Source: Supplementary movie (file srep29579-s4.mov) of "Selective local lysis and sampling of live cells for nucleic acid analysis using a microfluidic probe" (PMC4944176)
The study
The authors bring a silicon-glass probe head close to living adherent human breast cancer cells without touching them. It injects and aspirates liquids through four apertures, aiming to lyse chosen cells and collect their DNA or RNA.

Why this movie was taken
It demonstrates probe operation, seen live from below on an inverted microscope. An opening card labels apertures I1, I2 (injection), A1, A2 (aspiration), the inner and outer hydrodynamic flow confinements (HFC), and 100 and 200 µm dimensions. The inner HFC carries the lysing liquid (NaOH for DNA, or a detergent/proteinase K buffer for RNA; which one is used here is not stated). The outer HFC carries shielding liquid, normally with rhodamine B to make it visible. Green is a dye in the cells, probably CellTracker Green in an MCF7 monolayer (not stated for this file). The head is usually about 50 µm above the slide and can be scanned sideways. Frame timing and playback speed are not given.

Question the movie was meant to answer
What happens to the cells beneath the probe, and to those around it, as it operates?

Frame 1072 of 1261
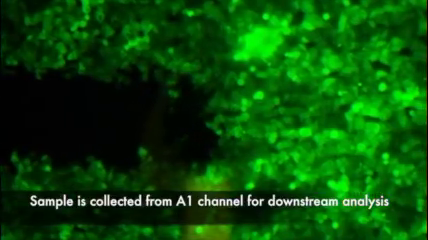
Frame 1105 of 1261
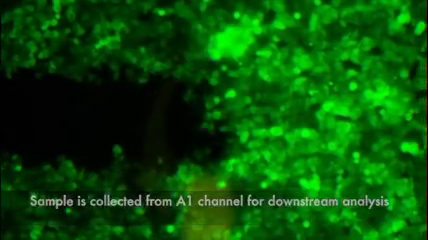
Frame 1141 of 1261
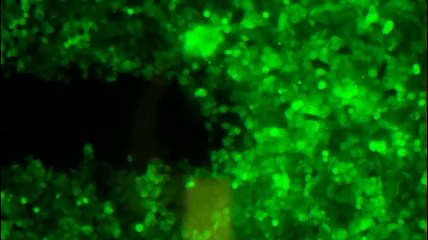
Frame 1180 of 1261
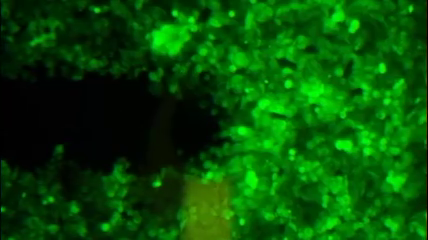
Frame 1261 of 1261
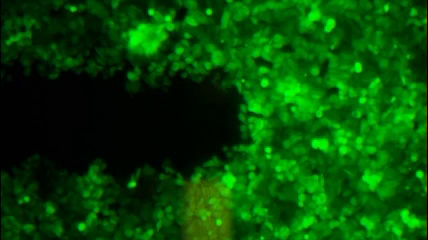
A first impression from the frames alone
The front moves upstream when the sheet stops, suggesting a measurable lethal-exposure lag. While the sheet moves, the front sits near I1's upstream edge. After the sheet stops, clearance continues and the front settles one to two cell widths further upstream. If the inner pocket is roughly symmetric about I1's axis, the visible downstream shield arc places the hidden upstream border close to this final position. Cells would then be carried a fixed distance into alkali before failing. Front position against scan speed would give the time from exposure to loss. The arc also swings upstream and fades near the end, so a pocket shift could contribute.

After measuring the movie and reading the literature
Cell clearing catches up when the scan stops
In the one scan stop on film, the edge of the cleared lane moved about one to two cell widths further into the cell sheet, probably because cells already in the alkali needed a variable short time to come off.

Two tests this idea needs cannot be run: there is one stop at essentially one speed, and the upstream edge of the alkaline pocket is invisible. The cause is therefore inferred.

As the probe clears a lane through an MCF7 sheet, the boundary between cleared lane and cells stays roughly in place while the sheet slides toward it. When sliding stops near frame 1208, the boundary moves further into the sheet. That is real: it averages x = 212 before, reaches 228 within about a dozen frames and ends at 230, and none of 252 moving frames reaches the post-stop mean. Three thresholds and a half-maximum profile agree. But loss did not become unusually fast: 79 of 248 moving windows advance as far into the sheet. Only the end point, and the fact that it holds, are unusual; and part of the advance began with a jump at 1195.

Did the chemistry's footprint move instead? The downstream arc sits about 6 px further upstream after the stop, about half the boundary's shift; 26 moving frames with a comparable arc had the boundary at 214. The obvious arc collapse begins at 1237, when 40 of 55 post-stop sites had already cleared. However, 8 of the 15 furthest-upstream sites cleared only with the collapse, so the very last edge owes something to the flow change.

A fixed carry distance is not supported. Sites were lost anywhere from 190 to 233 (5-95% of 1904). Losses are burstier than shuffled cell-sized blocks predict, but the typical same-frame patch is a single site, so wholesale peeling is not the rule. Best fit: a variable delay between entering alkali and coming off; cells still within their delay finish once the sheet stops. A pocket shift could add to it, and chance timing of one advance is not excluded.

No delay in seconds can be given. Playback speed is described inconsistently, and using the final front as the pocket border is circular; 40 moving sites cleared even beyond it. Loss of dye cannot separate lysis from detachment.

The authors already describe finite residence time, its dependence on speed and NaOH, and a static map of removal times, so a lag is expected. None of their figures or supplements shows the stop response. Probe theory suggests slow scanning hardly distorts the pocket, and trypsin streams also clear sheets after a delay. This is one live example of a known exposure-time limit.

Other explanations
1. Pocket shift upstream at the stop. FOR: arc 5.7 px further upstream after the stop, similar timing. AGAINST: the front moved about twice that; the 26 moving frames with arc at or above 162 had front 213.9 (max 222.3), and the 9 frames (6 separate runs) at the post-stop arc position had 214.5; arc-front correlation 0.11. Dipole theory gives dimensionless speed beta = pi*G*U*d/2Q; with assumed G 50 um, Q 6 uL/min, d 150 um and U of tens of um/s I get about 0.003, so scanning should hardly deform the pocket (two-aperture theory; inference). Partial contributor 35%; sole cause 8%.
2. Flow change at the end (arc collapse 1237-1258). Accounts for the late part: last 2 px of front, 15 of 55 sites, 8 of 15 furthest upstream. About 60% for that part; under 5% for the main advance.
3. A weakly attached patch clearing by chance at the stop. FOR: comparable advances are common (79 of 248 windows) and one began at 1195. AGAINST: end point outside all 252 moving frames, and it holds. About 20%, n = 1.
4. Threshold, bleaching or compression artefact: under 3%. Three thresholds and half-maximum agree; distant sheet green falls only 130 to 125.

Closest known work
Nearest: PMC4944176 (source; opened): same cells, probe and alkali; finite T_R, speed-limited lysis, static time-to-removal map. What is left as new: only the live response of the front to one stop, and the spread of loss positions at constant speed.
PMC4500946 (passages opened): two-aperture theory with moving probe; low dimensionless speed leaves the contour unperturbed and diffusion broadens its edge. No cell loss.
PMC3167843 (passages opened): laminar trypsin clears exposed epithelium in about 5 min on average. Same delayed loss in a confined stream; static, trypsin.
PMC11356282 (passages opened): removal time falls with shear; static channel, microglia.
PMC2794887 (passages opened): scanning probe operation only.
PMC3279217 (abstract only): single-cell chemical lysis in microwells.
Six searches found no report of a lysis front catching up at a scan stop.

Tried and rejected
Whole-patch peeling: an earlier reading from the kymograph, narrowed. Of 878 same-frame patches the median is 1 site, 90% are 4 or fewer, the largest 29; 25% of sites are in patches over 6 sites and 9% over 12 (null 0-1.3%). Burstiness beats block-shuffled nulls, but most loss is piecemeal; the 80-to-35% fall takes a median 27 frames, which is gradual.
Hidden upstream border: red averages showed the downstream arc but no upstream one; not evidence of absence, because bright green swamps faint red there. Mirroring the arc about the I1 axis (about 207.5) puts its centre near 252 and inner edge near 244 (computed), 5-14 px beyond the final front (230-239), so 'close to' is rough.
Speed dependence: 0.71-0.79 px/frame predicts about a 2 px change against 5 px scatter; untestable.
Scale: card bar and labelled aperture sizes disagree about twofold, so no micrometre claims.
Single-row arc fits caught cell edges and were replaced.

